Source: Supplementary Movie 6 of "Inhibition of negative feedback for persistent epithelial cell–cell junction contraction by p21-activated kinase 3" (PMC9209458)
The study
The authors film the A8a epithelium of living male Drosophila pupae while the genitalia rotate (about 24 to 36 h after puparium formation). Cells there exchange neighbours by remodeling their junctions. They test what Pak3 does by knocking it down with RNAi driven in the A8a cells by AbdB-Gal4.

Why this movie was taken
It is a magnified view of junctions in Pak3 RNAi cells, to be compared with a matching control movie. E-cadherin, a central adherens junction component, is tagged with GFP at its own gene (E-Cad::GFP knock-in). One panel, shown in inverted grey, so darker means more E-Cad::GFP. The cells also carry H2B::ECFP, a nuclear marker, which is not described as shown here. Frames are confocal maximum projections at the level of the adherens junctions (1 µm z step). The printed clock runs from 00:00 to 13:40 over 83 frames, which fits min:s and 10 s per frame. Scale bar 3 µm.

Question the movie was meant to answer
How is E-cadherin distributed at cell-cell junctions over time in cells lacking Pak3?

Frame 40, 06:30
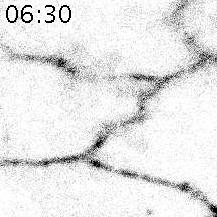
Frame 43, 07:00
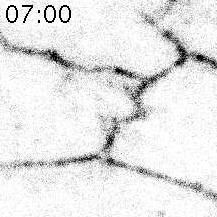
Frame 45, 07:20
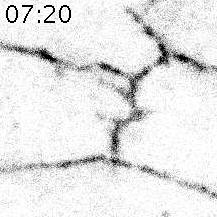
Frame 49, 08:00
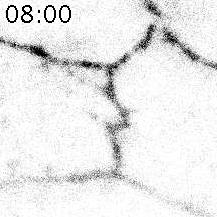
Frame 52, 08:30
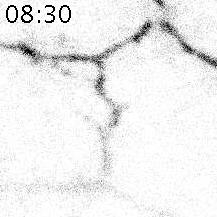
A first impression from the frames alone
One hinge point may persist for about seven minutes while only the arm below it grows overall. Seen: the lower bend of the 06:30 zigzag carries a tuft into the adjoining cell by 07:00. A similar extension marks the top of the lower arm at 08:50–09:30 and the kink from about 10:00 to the end. By eye, from the contact sheets, this point is about 1.7 µm from the lower vertex at 06:30–07:20, about 2.4 µm at 08:10, about 2.8 µm at 08:50, and about 3.3–3.5 µm at 11:10–12:30. Its distance from the upper vertex stays roughly 2–3 µm and ends near 2 µm. Inference: the contact's reversible pulses may hide net growth confined to one half, with a long-lived discontinuity between the halves. The notes treated these bends as separate transient folds.

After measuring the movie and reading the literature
One landmark splits a cell contact unequally
On the one Pak3-depleted contact filmed closely, a small E-cadherin side-spur can be followed for nearly seven minutes as it moves away from the lower corner, so the stretch below it lengthens; but at equal total length the stretch above is shorter by the same amount, so length is shared out differently rather than clearly added.

The contact in this Pak3 RNAi movie carries a small left-pointing E-cadherin spur at a bend. The first reader thought this point lasts about seven minutes and that only the arm below it grows. Everything here rests on one contact; no bleached mark or 3D stack exists, so cause is untested.

The landmark part holds. The spur is visible in every frame from 07:00 to the end, and signal beside the contact forms one unbroken ridge. An automatic track, not given my marks, agreed with them in 44 of 46 frames and beat all 200 time-shuffles. Identity is weaker before 07:00 and at the refocus between frames 53 and 54, and simply taking the brightest spur finds it in only 25 of 46 frames.

The lower arm does lengthen, from 1.7 to about 3.2 µm, while the upper ranges from 2.1 to 4.0 µm and ends slightly shorter. Focus inflates this: after frame 54 the lower arm looks longer as its vertex dims (-0.69). Keeping only frames with a bright lower vertex, it still goes from 1.80 to 2.94 µm, or 1.37 to 2.76 with the automatic hinge.

'Only the lower arm grows' is too strong. In bright frame pairs matched for total length, the lower arm gains 1.15 µm and the upper loses 1.13. The whole contact was as long at the start. Against that, at successive length minima the lower arm rises while the upper stays about level. Phase by phase, the side that changes alternates. A second spur keeps its spacing to the first while the piece beside the lower vertex gains 0.5 µm in bright frames. I infer that length is redistributed past passenger spurs, gained beside the lower vertex; spurs sliding along the membrane would look nearly the same.

The one magnified control contact, Movie 5, also keeps a long-lived bend between unequal arms. Its arms' anticorrelation equals the chance value and is not support. No Pak3 effect is claimed.

The paper marks protrusions on this contact in Fig. 4c and plots whole-junction pulsing in Figs 2g and 3b, but not half-contacts. Independently moving, sliding vertices (PMC6037471) and mechanically unequal ends of one junction (PMC8205493) are known. What remains is a modest single example of that kind, seen through an internal landmark.

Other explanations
1) Spurs slide along the membrane away from the lower vertex, with no end-specific gain (about 35%). For: +1.15/-1.13 balance at matched total; two spurs move together. Against: the minima show lower gain without matching upper loss. Untested: bleach mark. 
2) Focus/tilt as main cause (about 12%; certainly contributes to peaks). For: length rises as the lower vertex dims (-0.69 after f54); refocus jump at 53-54. Against: the shift stands in frames with a bright lower vertex; tilt alone for 1.7 to 3.2 µm needs about 58 degrees. Untested: z-stacks are not supplied. 
3) Successive tufts mistaken for one (about 8%). For: weak before f43 and at 53-54; brightest-spur detection 25/46. Against: z 3.20 versus null maximum 1.62. 
4) Pak3-specific hinge caused by large actin protrusions and local E-cadherin loss (not given weight; untestable with one contact per genotype). For: paper's Fig. 4c-h. Against: a lasting bend in the one control contact.

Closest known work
Nearest: PMC6037471 (opened, passages; Vanderleest 2018). Same: vertices of one interface move independently, slide along membranes and take turns, with compensating interface lengths. Differs: fly germband, shortening, no landmark inside the interface. Left as new: a spur inside one re-extending A8a contact that shows the unequal sharing, in one example. 
PMC8205493 (opened, passages; Huebner 2021): active and passive vertices and mechanical heterogeneity along single shortening Xenopus junctions; cites optogenetic asymmetric shortening (Cavanaugh 2021, searched for, not found). 
PMC8887740 (opened, passages): model of vertex sliding and cortical slippage; mechanism only. 
PMC3817131 (opened, passages): lateral junction mobility on elongating amnioserosa contacts; no lasting spur. 
PMC5589913 (abstract only): Rab35 ratchet, whole-interface steps and reversals. 
PMC9209458: source.

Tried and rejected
Brightest-spur detection as sole test (25/46). Linking the hinge to the early left spur of frames 8-23: lost in the bright vertex region by about frames 26-32. Duplicate frames: none flagged. Mirror-image halves in the main movie: r = -0.04 overall, 0.74 early, -0.29 late. Control anticorrelation as support: dropped, equals its shuffled null. Net growth in one half: weakened by matched-total pairs. Pak3-specific effect: not claimed, one contact per genotype.

